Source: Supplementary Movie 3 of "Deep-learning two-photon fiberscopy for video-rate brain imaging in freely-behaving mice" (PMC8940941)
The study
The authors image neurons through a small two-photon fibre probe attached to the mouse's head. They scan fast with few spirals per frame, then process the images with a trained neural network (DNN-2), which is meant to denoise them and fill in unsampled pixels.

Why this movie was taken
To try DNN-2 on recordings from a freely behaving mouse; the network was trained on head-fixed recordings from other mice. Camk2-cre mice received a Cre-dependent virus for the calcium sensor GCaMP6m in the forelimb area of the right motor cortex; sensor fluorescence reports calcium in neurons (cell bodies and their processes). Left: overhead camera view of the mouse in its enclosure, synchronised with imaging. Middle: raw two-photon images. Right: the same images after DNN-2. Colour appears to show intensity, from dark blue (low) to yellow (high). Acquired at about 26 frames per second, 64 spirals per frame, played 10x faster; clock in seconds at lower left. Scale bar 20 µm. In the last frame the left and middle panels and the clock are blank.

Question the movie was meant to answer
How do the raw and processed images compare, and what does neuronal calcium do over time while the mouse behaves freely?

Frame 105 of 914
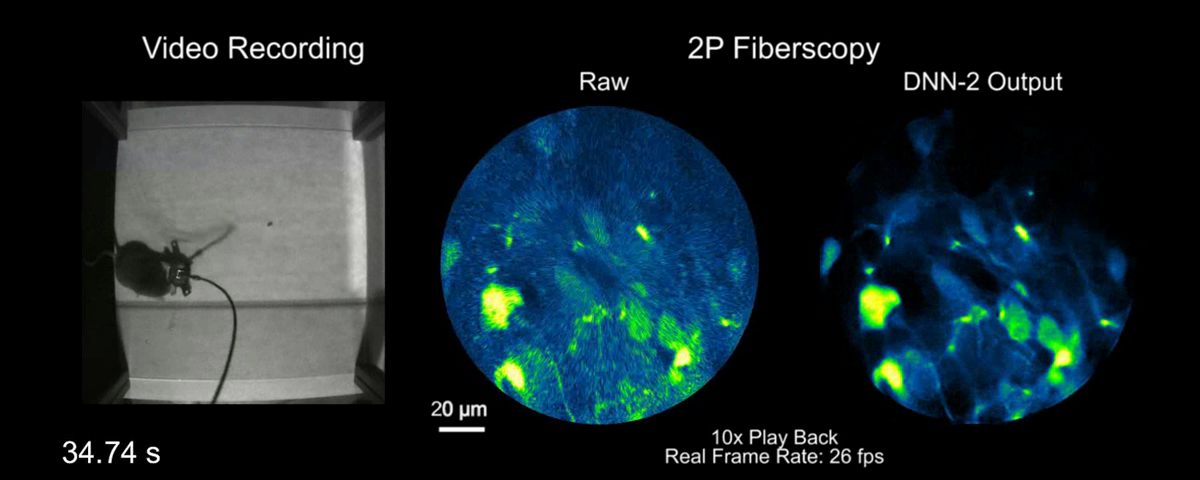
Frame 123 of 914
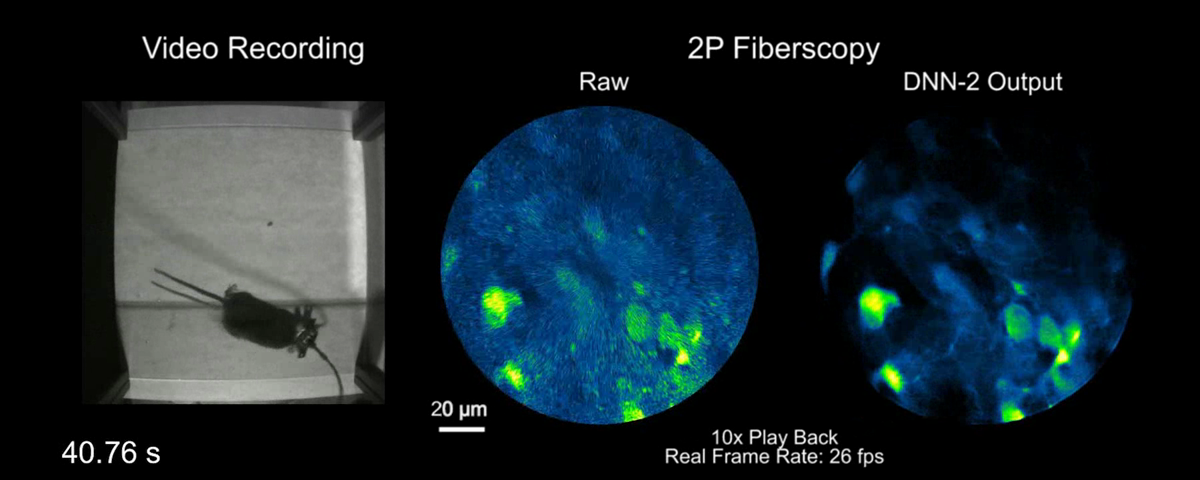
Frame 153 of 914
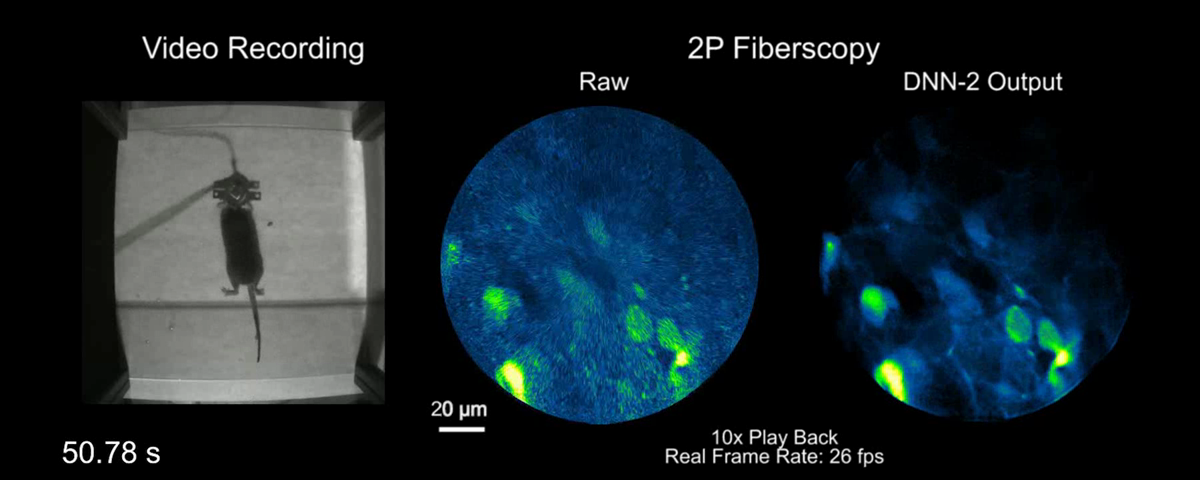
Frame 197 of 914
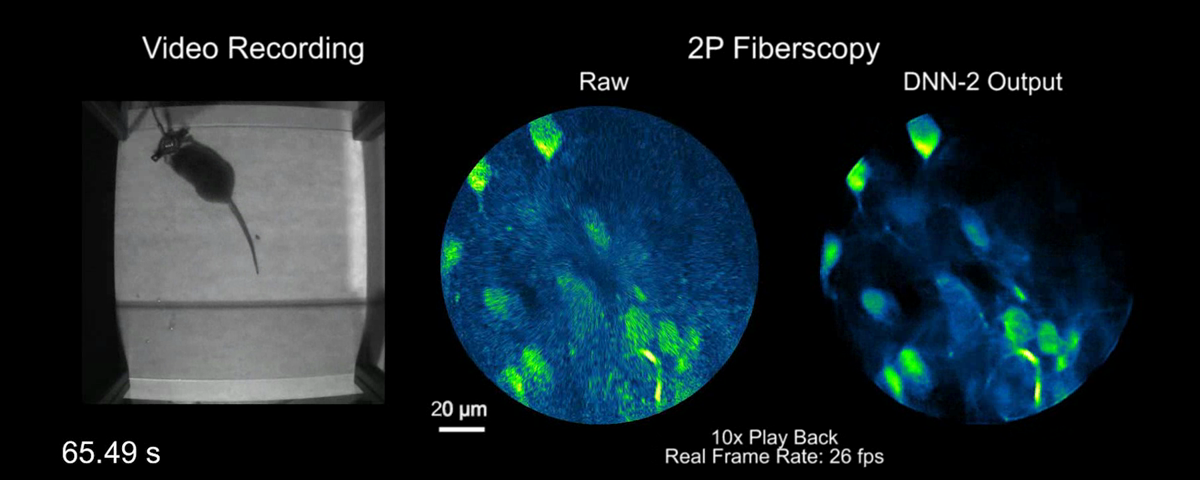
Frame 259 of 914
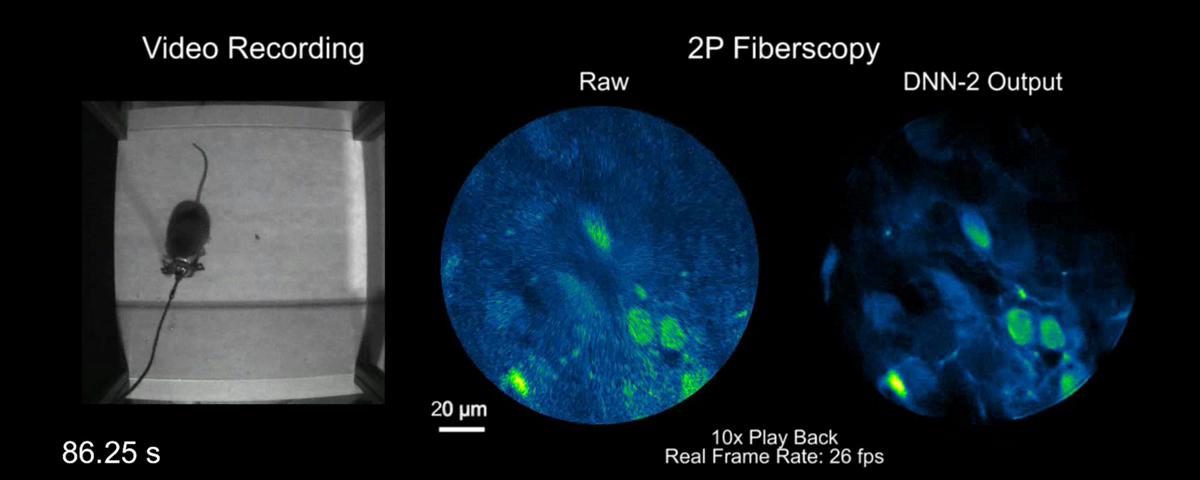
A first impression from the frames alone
A recurring motif: two distant somata and one thin process light together four times across the recording. Seen: at about 34.7, 165.8, 174 and 252.7 s the side-edge and lower-margin somata are both bright, and the same short process below the lower central soma is lit at the same place. When only one soma is bright (side-edge at 226 s, lower-margin at 86 s) this segment is not comparably lit. It is also gone by 183 s, while both somata are still fading. A process touching the upper side of the first oval soma joins at 34.7 and 165.8 s. The notes treat these as separate events. Inference: the segment may belong to an excitatory dendrite or axon that is recruited only when this ensemble fires together, so it would mark one network state that recurs minutes apart. It recurs in different behavioural settings. A repeated small focus position could mimic it.

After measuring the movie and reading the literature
Thin branch follows one cell, not a group
In a freely moving mouse's motor cortex, a thin nerve branch that seemed to light only when two distant cells were active together in fact flashes briefly when one of them brightens, even while the other is dark, so it is most simply a branch of that one cell.

The first reader saw two distant cell bodies and a short thin process light together at four times and suggested that the process is recruited only when this ensemble fires. The four co-activations are real, in raw and network-processed images. The exclusivity is wrong.

What cannot be tested comes first: the process was not traced to any cell, there is no z-stack or reference channel, and this is one process in one field. The parent cell is inferred.

What is seen is that the process follows one of the two somata. The lower-margin soma, L, rises or re-rises eight times. The left limb of the process responds at eight of eight in the processed panel and seven of eight in raw (circular-shift p = 0.002). At frame 241 and at 397-403 it lights with L while the side-edge soma, S, is dark. At three clean S-alone rises (57, 673, 837) it does not respond, and near 252 s it stays at baseline while S rises, lighting at 753 with L. Among fifteen somata tested, L predicts it best (r = 0.62, 0.66 raw); S reaches 0.20 and 0.27, falling to about zero once the four cited events are left out, while L keeps 0.49 and 0.61.

The reader missed this because the process fades in 1-2 s while L stays bright longer. The chosen 'L alone' frame, at 86 s, lies about 6 s after an L rise at which the process was lit.

Some measurements go against a simple reading. Four of twelve limb rises in the processed panel, and one of seven in raw, occur without L; one is neuron 9 entering the mask, one a faint oblique fibre, and two are unexplained. The raw panel misses one L rise, and single events often do not exceed the 95th percentile of all windows. A second fibre crosses the right limb. Lateral shift is at most 0.2 px and dark landmarks barely change.

The simplest account, about 70%, is a neurite of L passing through the focal plane. A neurite of a partner cell remains possible. S and L are modestly correlated, which is enough for the pair to recur.

The source paper plots S and L as neurons 10 and 15 but does not segment or discuss the process. Its other movies show different fields. Kerlin et al. report that most dendritic transients in motor cortex coincide with global events; Francioni et al. report strong coupling with slower somatic kinetics. This is a known kind of soma-neurite coupling.

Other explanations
1. Process recruited only by the S-L ensemble, about 3%. For: the four cited frames; S rises alone correlate weakly with the process (r = 0.24, p = 0.01 DNN; 0.29, p = 0.002 raw), and the S weight in raw is marginal (p = 0.04). Against: 2 events with S dark; 0 of 3 clean S rises; S correlation vanishes outside the cited events.
2. Neurite or axon of an unseen cell often co-active with L, about 25%. For: no traced connection; uneven amplitudes; some limb rises without L; lag at 135-137. Against: same kept frame at 7 of 8. Not excluded.
3. Focus or lateral shift, about 2%. Against: lateral change at L rises at most 0.2 px; dark landmarks change by at most 5 grey levels. Other cells do change at some L rises without a common sign: neuron 6 +63 and +34 at 495 and 521, oval soma +24 at 103, neuron 17 -14 at 753, which reads as their own activity. No calcium-independent channel, so a small axial shift is not strictly excluded.
4. DNN invention, under 1%: the process is in the raw panel.
5. Optical bleed from L: about 95 px (about 42 µm) away, and the process fades while L stays bright.
6. Movement: camera-motion rank at the 8 L rises spans 0.17-0.83, no consistent link.

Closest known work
Nearest, PMC6821494 (Kerlin 2019; passages opened): soma and contiguous dendrites in mouse motor cortex, including layer 2/3; most dendritic calcium transients coincide with global events, others are rare; soma and dendrite decay times differ. Same: thin-process transients aligned with a soma. Differs: head-fixed task, dendrites reconstructed.
PMC6974354 (Francioni 2019; passages opened): layer 5 visual cortex; high soma-dendrite coupling unaffected by locomotion; kinetics slower in soma than dendrite. Differs: layer, area, head-fixed.
PMC5686812 (passages opened): layer 2/3 motor cortex somata and dendrites imaged at separate depths; no coupling test in the passages read.
PMC8376248 (abstract only): recurring layer 2/3 ensembles in visual cortex.
Left as new: only that one such process is seen in one freely moving mouse, with its parent cell unproven.

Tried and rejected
Brightness-state tests are weak because somata stay bright for many seconds: the process is lit in 16% of frames with L alone, 16% with both, 0% with S alone, 3% with neither. Rise-aligned tests replaced them. With the whole-process mask, S rises also scored p = 0.02 DNN and 0.007 raw, because two S rises (497, 523) coincide with L rises; excluding the cited events removes it. Splitting the mask into limbs separated the L-linked left limb from an earlier right-limb fibre; this split was made after seeing the data. The rises at 135 and 521 were added by eye; the automatic list, which instead held 851 (weak, 8.8), gave the same p = 0.002. The smallest possible p here is 0.002. An S response of 33.9 at 747 was traced to the window reaching L's rise at 753. The 'flame' process beside the oval soma peaks at 97, 497-509 and 753-755: it also joins the fourth event, precedes L at the first, and adds no weight to the model (-0.02). Only every second frame (0.67 s) was available, so order within that is unknown.

